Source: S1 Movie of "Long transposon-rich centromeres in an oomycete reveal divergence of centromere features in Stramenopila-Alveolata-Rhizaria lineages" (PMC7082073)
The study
The authors investigate the centromeres of P. sojae, a filamentous, fungal-like soybean pathogen. They tag the centromeric histone CENP-A with GFP to follow centromeres in living cells, and map the DNA it binds by ChIP-seq and long-read genome sequencing.

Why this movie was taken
It belongs to the live-imaging part, following CENP-A during vegetative (hyphal) growth. The strain appears to be the homokaryotic one in which GFP-CENP-A is expressed from its own locus after CRISPR/Cas9 gene replacement, with no drug or other treatment mentioned. Green is GFP-CENP-A, marking centromeres; it seems to be overlaid on a transmitted-light view of the cell. No separate nuclear marker is mentioned for this movie. Single panel; time-lapses were taken on a DeltaVision deconvolution microscope with a 40x oil objective. The printed clock runs from 0 to 840 min over 169 frames, so about 5 min per frame. There is a scale bar, but its length is not stated for the movie.

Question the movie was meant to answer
Where is CENP-A in the growing hypha, and does its arrangement change over time, including when nuclei divide?

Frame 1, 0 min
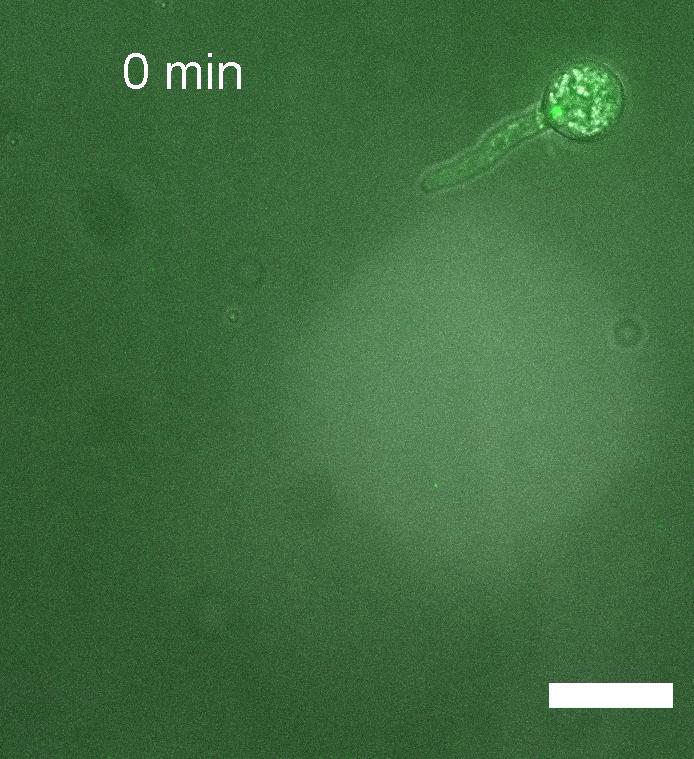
A germinating spore of *P. sojae*, most likely an encysted zoospore, is starting a hypha: the round cell has pushed out a single germ tube about two cyst diameters long. The tube extends by secreting membrane and wall material at its tip, driven by turgor and, in a cyst, fuelled largely by stored reserves. Oomycete hyphae are coenocytic, so nuclei divide without routine septation and spread through shared cytoplasm. Zoospores of *Phytophthora* usually carry one nucleus, which would found this whole population.

CENP-A replaces histone H3 in centromeric nucleosomes and provides the base on which kinetochores assemble, so GFP-CENP-A should show where each nucleus holds its centromeres. The movie asks whether they stay gathered or disperse, and what they do as nuclei move and divide.

At present one compact, intense spot stands out at the cyst margin beside the germ tube's base, and none is evident in the tube. It is probably the clustered centromeres of a single nucleus poised to enter the tube, though without a nuclear marker this is inference. The coarse granules filling the cyst are better read as refractile lipid and vesicle stores, perhaps with some autofluorescence, than as many centromeres; they could hide a second nucleus.

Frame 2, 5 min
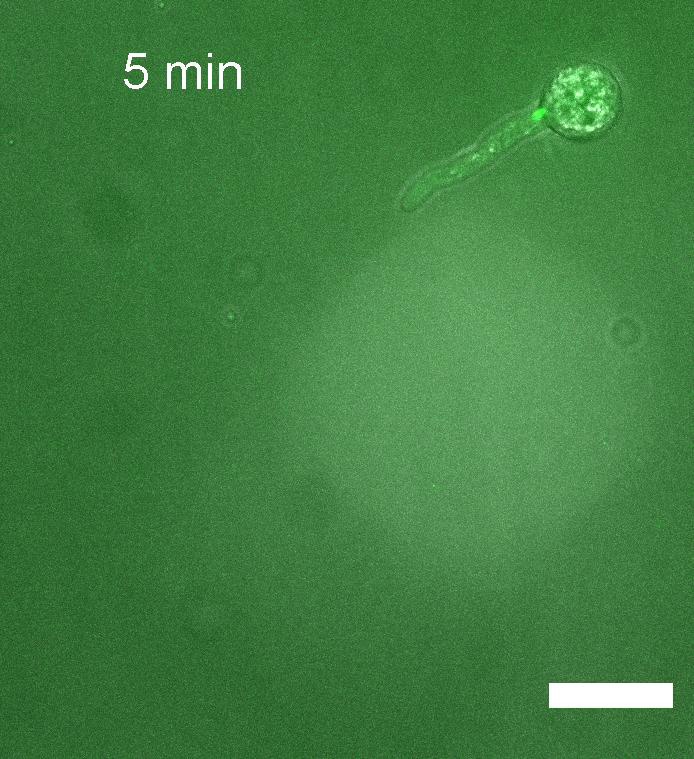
The nucleus appears to be leaving the cyst: its CENP-A focus has moved from just inside the cyst margin into the neck of the germ tube, about a fifth of a cyst diameter in 5 min. It remains a single focus, so the centromeres stay gathered while the nucleus travels. This supports reading it as one nucleus's centromere cluster, and no second focus stands out in the cyst now that it has gone.

The focus is now drawn out along the tube axis. The nucleus is probably being squeezed through the narrow neck, perhaps pulled along microtubules by motors with the centromere cluster near its leading end. Early spindle elongation could look similar, but nothing has separated.

Meanwhile the tip has advanced by roughly a third of a cyst diameter, and brighter granules now dot the middle of the tube. Cyst reserves are probably moving forward with the cytoplasm to feed tip growth, and that flow may also help carry the nucleus.

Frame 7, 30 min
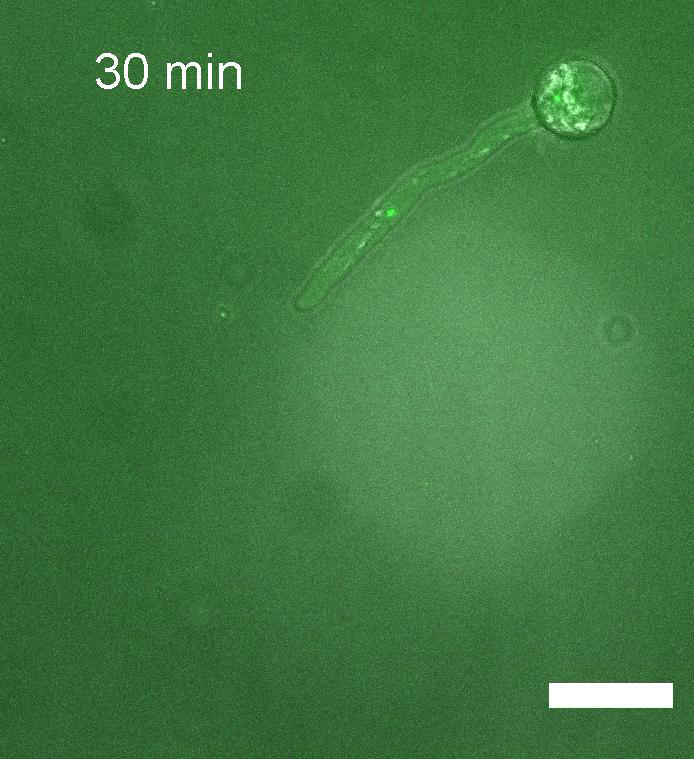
The nucleus has most likely divided. Its single CENP-A focus, still drawn out in the neck at 10 min, resolved into two compact foci by 15 min, about 0.4 cyst diameters apart along the tube. The elongation I put down mainly to squeezing was therefore probably early centromere segregation. Two nuclei already overlapping in the neck could look similar.

The foci then took opposite paths: one returned into the cyst, while the other travelled down the tube. They are now over two cyst diameters apart, probably too far for spindle elongation alone, so motors on cytoplasmic microtubules and streaming probably carried the daughters onward. The tube nucleus moved fastest between 20 and 25 min, then slowed to roughly the tip's pace, about 1.5 cyst diameters behind it. Each focus stayed tight, so centromeres remain clustered after division.

The tube grew steadily by about 1.7 cyst diameters. A smooth region in the cyst is probably a vacuole expanding as reserves leave.

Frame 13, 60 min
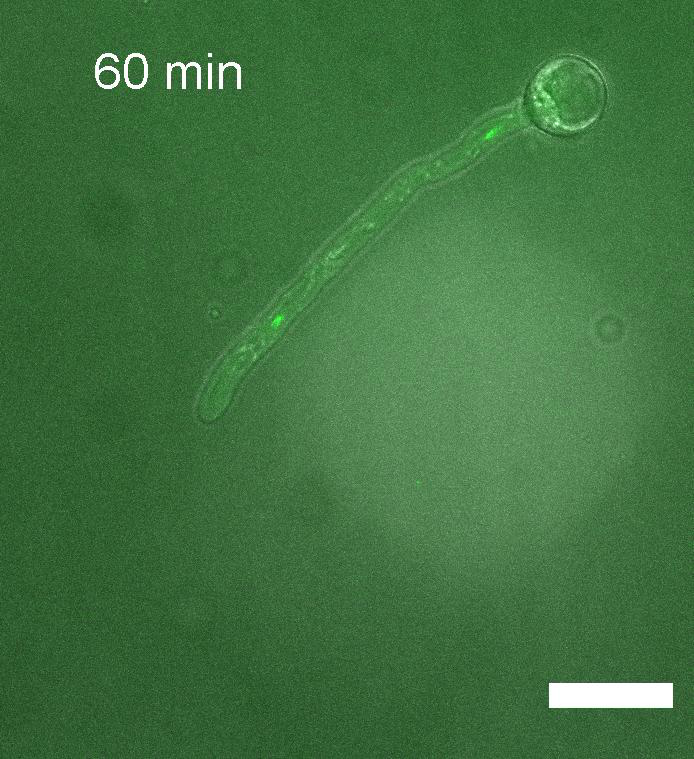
Both nuclei are now in the hypha, and neither has visibly divided. The cyst nucleus's CENP-A focus moved about near the cyst's exit, reached the neck by 45 min, lingered there until 55 min, then entered the tube. The leading focus kept pace with the tip, still about 1.5 cyst diameters behind it, while the tube grew another 1.8 cyst diameters. Microtubule motors probably help hold that spacing, with streaming contributing.

The leading focus stretched into a streak at 40–45 min but was one compact spot again by 50 min. Elongation alone therefore does not signal division; it may reflect deformation of a moving nucleus, or blur. The rear focus is similarly drawn out now, which need not mean mitosis.

The smooth compartment now fills most of the cyst, confining the granular cytoplasm largely to the neck side. This strengthens the vacuole reading: as it enlarges, it probably displaces cytoplasm, reserves and perhaps the last nucleus into the hypha, sustaining growth without much new cytoplasm.

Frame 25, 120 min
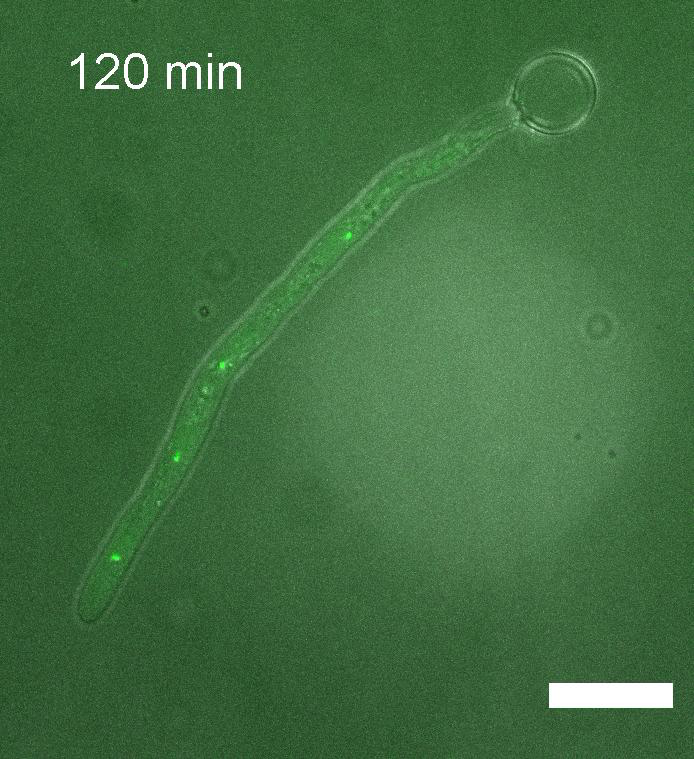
The second round of nuclear division has most likely turned two nuclei into four, all sharing one hypha. The rear CENP-A focus was single at 75 min, then a close pair by 80 min. By 90 min the pair lay about two cyst diameters apart, a spacing it then held only loosely (about 1.4–2.2), so rapid transport after mitosis, probably on microtubules, gave way to positioning. The leading focus dimmed and broadened into two short bars within one patch of haze at 90 min and was two foci by 95 min, near-synchronously, as might be expected of nuclei sharing cytoplasm. Taking the first division at 10–15 min, one cycle lasts roughly 65–85 min.

The leading nucleus's centromeres may therefore spread a little as the spindle forms, though focus could also dim them, but every daughter ends with one compact focus. The foremost daughter now travels less than one cyst diameter behind the tip, closer than its parent did.

The tip grew about 2.8 cyst diameters, somewhat more slowly than before. The cyst now looks empty of granules and the cytoplasm has begun to withdraw from the base of the tube, continuing the forward transfer. A small refractile body at the neck could be a wall plug beginning to seal it off, but that is a guess.

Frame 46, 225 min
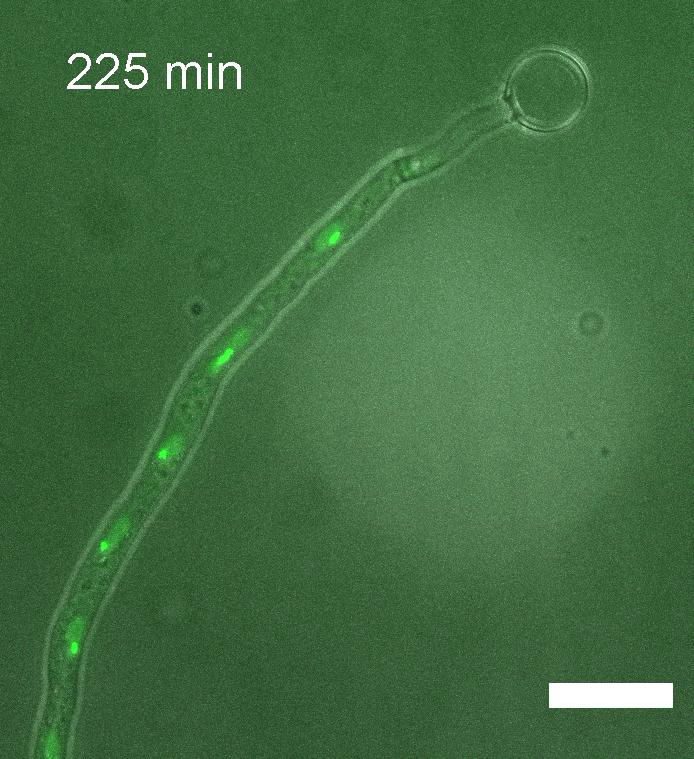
The third round of nuclear division has probably begun to turn four nuclei into eight; six are in view, and the tip outgrew the field before 170 min. The wave ran tipward: the rear nucleus had two CENP-A foci at opposite ends of one haze at 180 min and two separate nuclei by 190, its neighbour followed at 185–195 min, and the third became broad and dim before resolving at 205–210 min. Shared cytoplasm therefore synchronises them loosely. The cycle is now about 90–120 min, slower than before.

A diffuse haze, clear from about 145 min, now surrounds most foci, outlining oval nuclei. It is probably unincorporated GFP-CENP-A, and it supports one centromere cluster per nucleus. The cluster sits at one end, tipward in the foremost clear nuclei. One daughter carried it rearward at 210 min, then tipward at 225 min as the nuclei moved forward, so centromeres probably lie near the microtubule-organising centre that leads movement.

The cytoplasm withdrew from the oldest hypha to a boundary at the first bend by about 135–140 min. This is a better candidate for the seal than my earlier neck plug: in P. infestans germ tubes, wall plugs seal off the emptied base after cytoplasm retreats toward the tip [PMC5306229].

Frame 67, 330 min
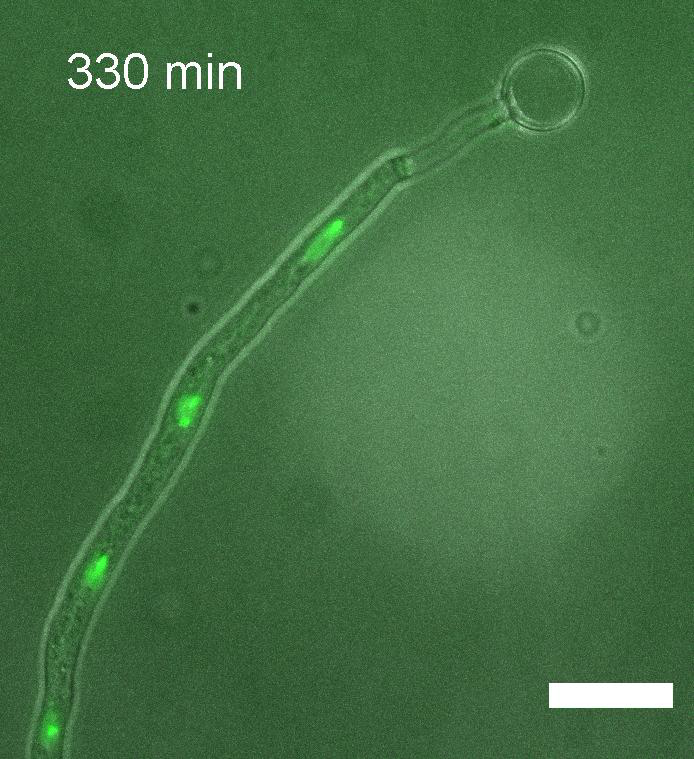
The nuclei in this older stretch of hypha have not visibly divided for about 105 min, while net traffic continued toward the unseen tip. Each nucleus keeps one CENP-A cluster, and the count falls from six to four as leading nuclei leave the field. Spacing widens from roughly 1.3–2 to 2–2.8 cyst diameters. The four that remain last divided at about 180–195 min, so the cycle has again lengthened or paused, perhaps as growth and resources concentrate at the tip. The second nucleus's cluster now looks two-lobed, but a long streak at 285 min was not followed by separation.

The rear nucleus supports the idea that its centromere end leads. Between 295 and 320 min it reverses about every 5 min: at 300 and 310 min it lies tipward with its cluster in front, at 305 and 315 min it is back with the cluster facing the cyst. In the largest run, at 305–310 min, the nucleus stretches and its centre moves about 0.7 cyst diameters while the cluster moves 1.2. Stretching toward the centromere end suggests a pull there, probably by motors on microtubules, rather than streaming alone; in P. palmivora, stretched nuclei carry their centrosome at the leading tip [PMC6775453].

The cytoplasm edge stayed at the bend and the remnant behind it vanished, strengthening the septum reading.

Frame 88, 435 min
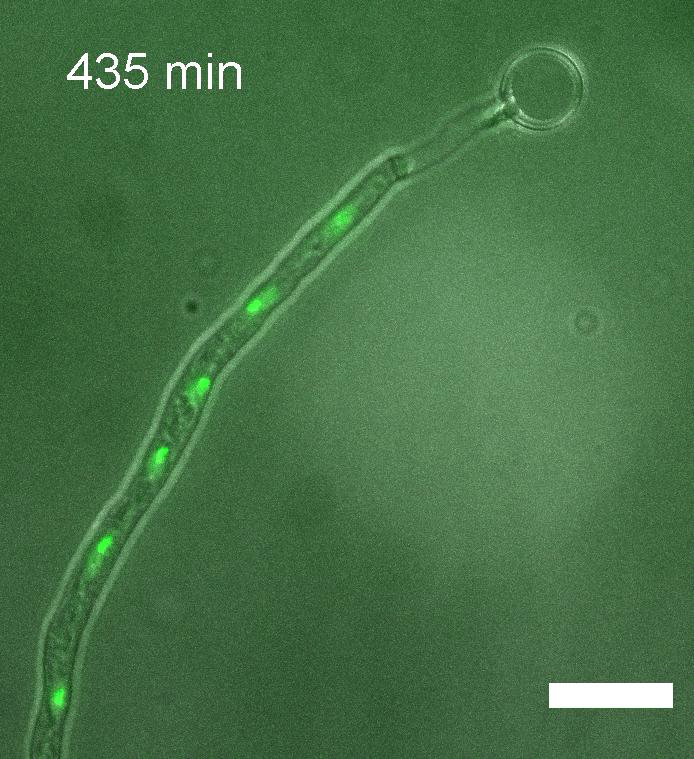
Three nuclei have most likely completed another division. The second nucleus's two-lobed CENP-A cluster at 330 min, which I treated cautiously, was probably early centromere segregation: its foci lay at opposite ends of a narrow haze at 335 min and in separate nuclei by 340. The rear nucleus followed at 345–350 min, and the third at 370–375 min, just as the foremost left the field, leaving six in view. The third's two daughters together carry about the signal their parent had, so this is a division rather than an arrival. The older hypha has not left the cell cycle: these nuclei last divided about 150–185 min earlier, so the cycle has lengthened, and the order, middle then rear then front, is no simple wave.

At 365 min two nuclei lie side by side, each with its cluster at the end facing the other, and by 370 min they have separated in the same order. They probably met and backed away, which bulk streaming alone would not readily explain. Several nuclei then shift tipward by 380 min, and by 435 min have returned about one cyst diameter. Three now carry their clusters cystward, consistent with the centromere end leading; the second nucleus, still facing tipward, is an exception or has just reversed.

Spacing has tightened to roughly 1–2 cyst diameters, because there are more nuclei and perhaps because fewer are exported tipward. Each still keeps one cluster.

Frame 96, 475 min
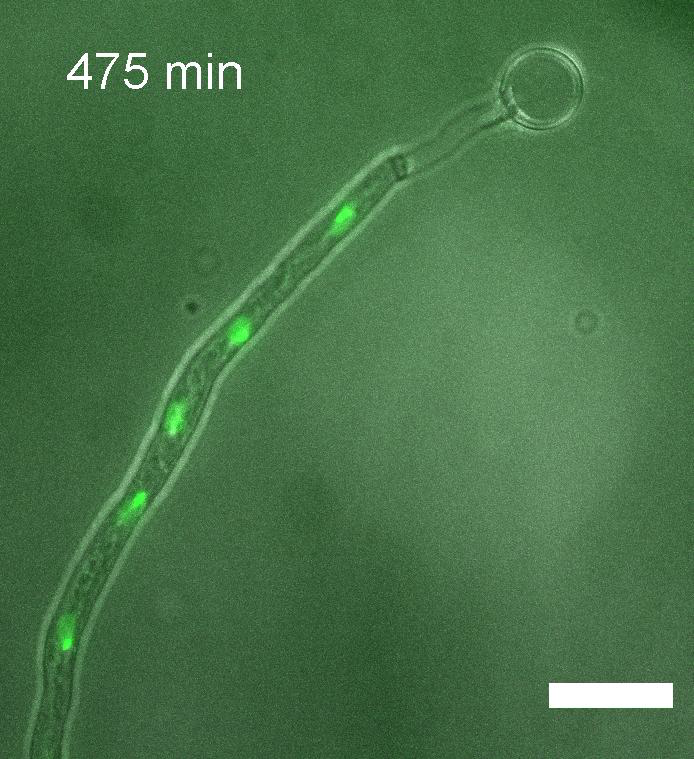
The nuclei shuttle back and forth through the shared cytoplasm without visibly dividing. The middle nuclei shift tipward by 450 min, and the second and third move tipward again at 455–460 min. Most then swing back toward the cyst by 470 min, with excursions of up to about 1.4 cyst diameters. The count alternates between six and five as the foremost nucleus crosses the field edge. No focus splits into a lasting pair, and about 100–140 min after the last divisions that is still within the previous cycle length.

CENP-A clusters turn with the traffic: the second and third nuclei carry theirs at the tipward end at 460 min and the cystward end at 470 min. This strengthens the idea that the centromere end leads, probably coupled to a microtubule-organising centre pulled by motors. Whether the whole nucleus turns or the cluster slides around its envelope is unresolved.

Neighbours do not always move together, arguing against streaming alone. The rear nucleus strays only about a third of a cyst diameter, perhaps constrained near the septum.

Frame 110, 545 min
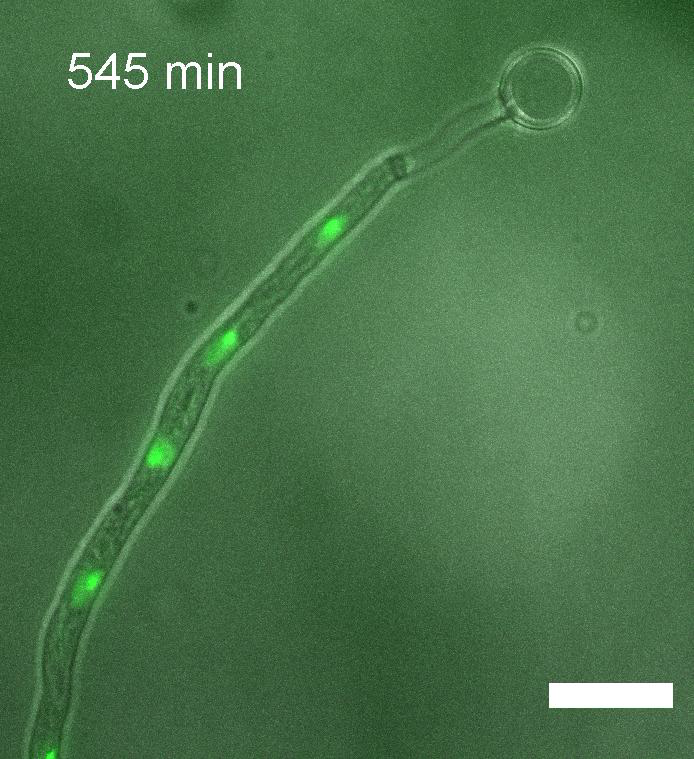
The nuclei keep shuttling without dividing. It is now about 170–210 min since the last divisions seen here, beyond the previous 150–185 min cycle for most, so nuclei in this older hypha have slowed further or paused.

The movement is graded along the hypha. By 500 min the fourth and fifth nuclei have moved tipward by about one cyst diameter, the third by about half and the rear two by a fifth or less. By 535 min most of those still in view have swung back. Spacing loosens from about 1–1.9 to 1.6–2.1 cyst diameters, probably because cytoskeletal forces spread the nuclei more evenly, although stronger streaming away from the septum could contribute.

The fourth nucleus does not glide tipward but rocks there: it steps tipward at 480, 490 and 500 min with its CENP-A cluster in front, and steps back at 485 and 495 min with the cluster facing the cyst. The centromere end thus switches with each reversal, within 5 min. The second drifts slowly tipward after 535 min with its cluster trailing, so the centromere end leads often, not always. The fourth's cluster stretches into streaks at 485 and 535 min and then compacts, so centromeres stay gathered.

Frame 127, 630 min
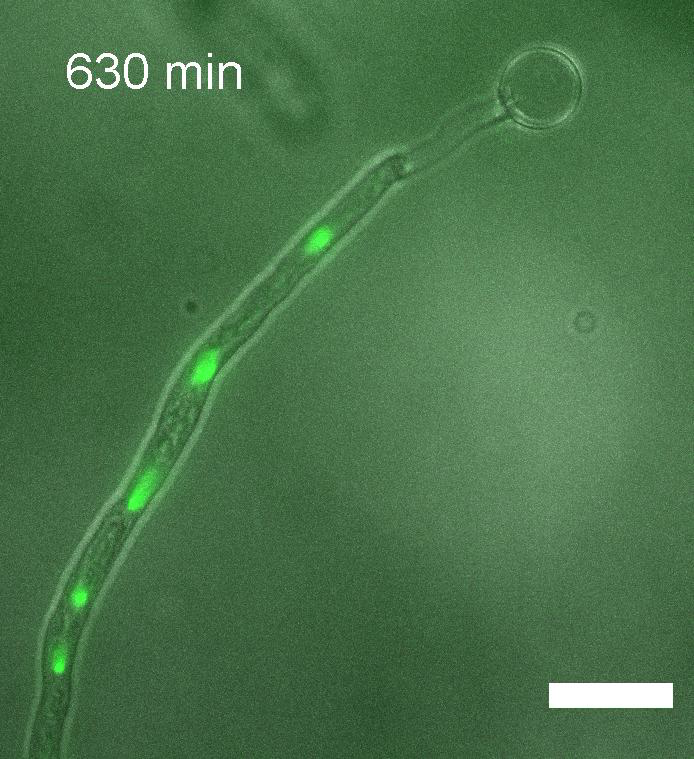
One nucleus farther from the septum has divided, so the older hypha had slowed its cell cycle rather than left it. The fourth nucleus's single CENP-A focus at 615 min becomes two-lobed at 620 min, two foci joined by haze at 625 min, and two small nuclei about 0.8 cyst diameters apart at 630 min. The daughters together carry about the signal of their parent, so the fifth nucleus, last seen near the field edge at about 605 min, need not have returned. Division comes about 285 min after this nucleus's probable parent divided, if the nuclei kept their order. The nearer three remain single; the second and third have become broad and bright, possibly preceding mitosis.

Beforehand, the nuclei kept shuttling. At 560 min the second had moved cystward while the third moved tipward, each with its cluster in front. The third and fourth then swung cystward by 575 min and tipward by 600 min, clusters often leading. Near the field edge the fifth stretched out behind a cystward cluster at 575 and 585 min, its haze narrowing to a neck. Such opposed movement and stretching again favour motors over streaming alone.

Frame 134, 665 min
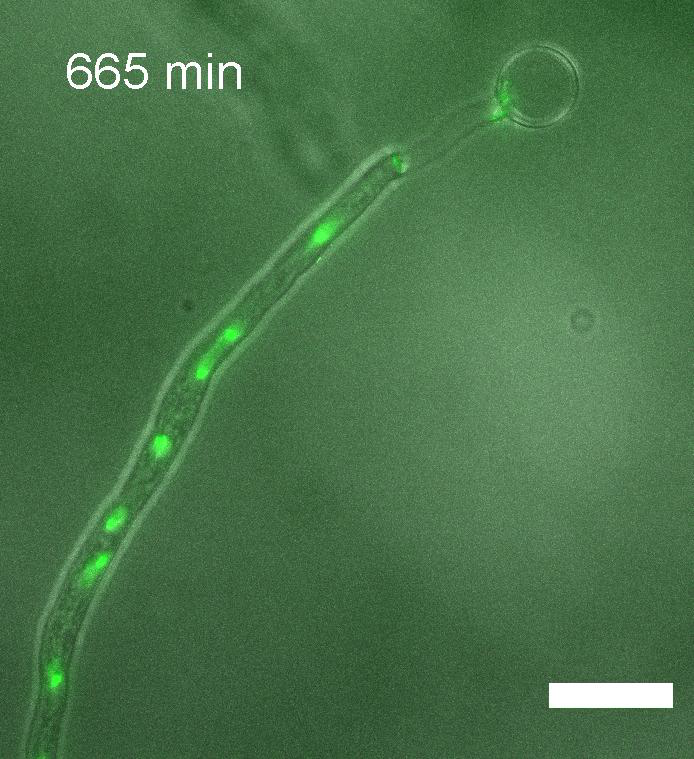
Mitosis now runs back toward the septum: the third nucleus, then the second, divide about 35–40 min after the fourth. The fourth's two foci persist and move apart, strengthening the division reading.

The third nucleus's broad signal becomes two-lobed at 655 min and two foci by 660 min; these are about one cyst diameter apart at 665 min. The second follows roughly 5 min later. In each case the two daughters share the parent's signal about equally. The rear nucleus stays single after a transient streak; its nuclear signal is only about 70% of what its neighbours held before dividing. The third-round wave ran tipward, so direction is not fixed, and nearby nuclei probably share diffusible cell-cycle regulators.

Each separating pair has CENP-A foci at opposite ends of a narrow bridge of haze. Unincorporated GFP-CENP-A probably remains inside an intact envelope, fitting the closed mitosis reported in P. palmivora, where a nuclear reporter did not leak during division [PMC6775453], with an elongating spindle driving centromeres poleward while they stay clustered.

Fluorescence also appears at the septum and cyst neck, at both places by 660 min. Irregular and in largely emptied hypha, it is probably autofluorescent debris or wall material rather than centromeres; nothing here shows why it appears so suddenly.

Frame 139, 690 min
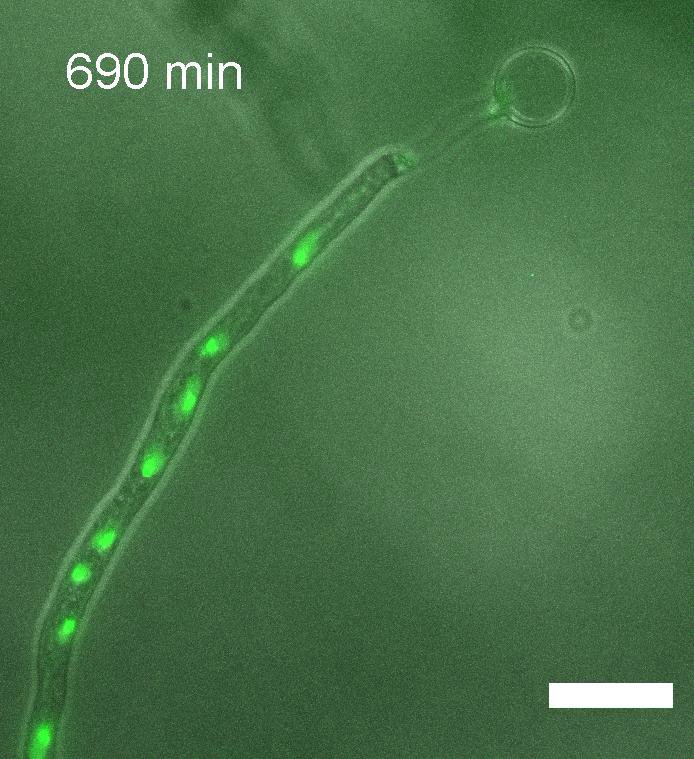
The second nucleus completes division within 5 min: the narrow haze bridge between its CENP-A foci is gone by 670 min, leaving two separate nuclei about 1.3 cyst diameters apart. The spindle has probably disassembled and the envelope pinched into two, while each daughter keeps one centromere cluster.

Interphase traffic then resumes. The second nucleus's daughters draw back to under one cyst diameter apart, and the fourth's, 1.5 apart at 665 min, close to about 0.7. Such approaches suggest independent motors moving each nucleus rather than a lasting spindle link. At 680 min, nuclei from different parents lie with haze between outward-facing clusters and separate again, so a bridge-like image alone is not proof of mitosis.

The rear nucleus shifts cystward, then tipward, without dividing, so the mitotic wave has not visibly reached it. Eight nuclei are now in view because one moved inward from the field edge. The septum's fluorescence weakens, fitting debris better than centromeres.

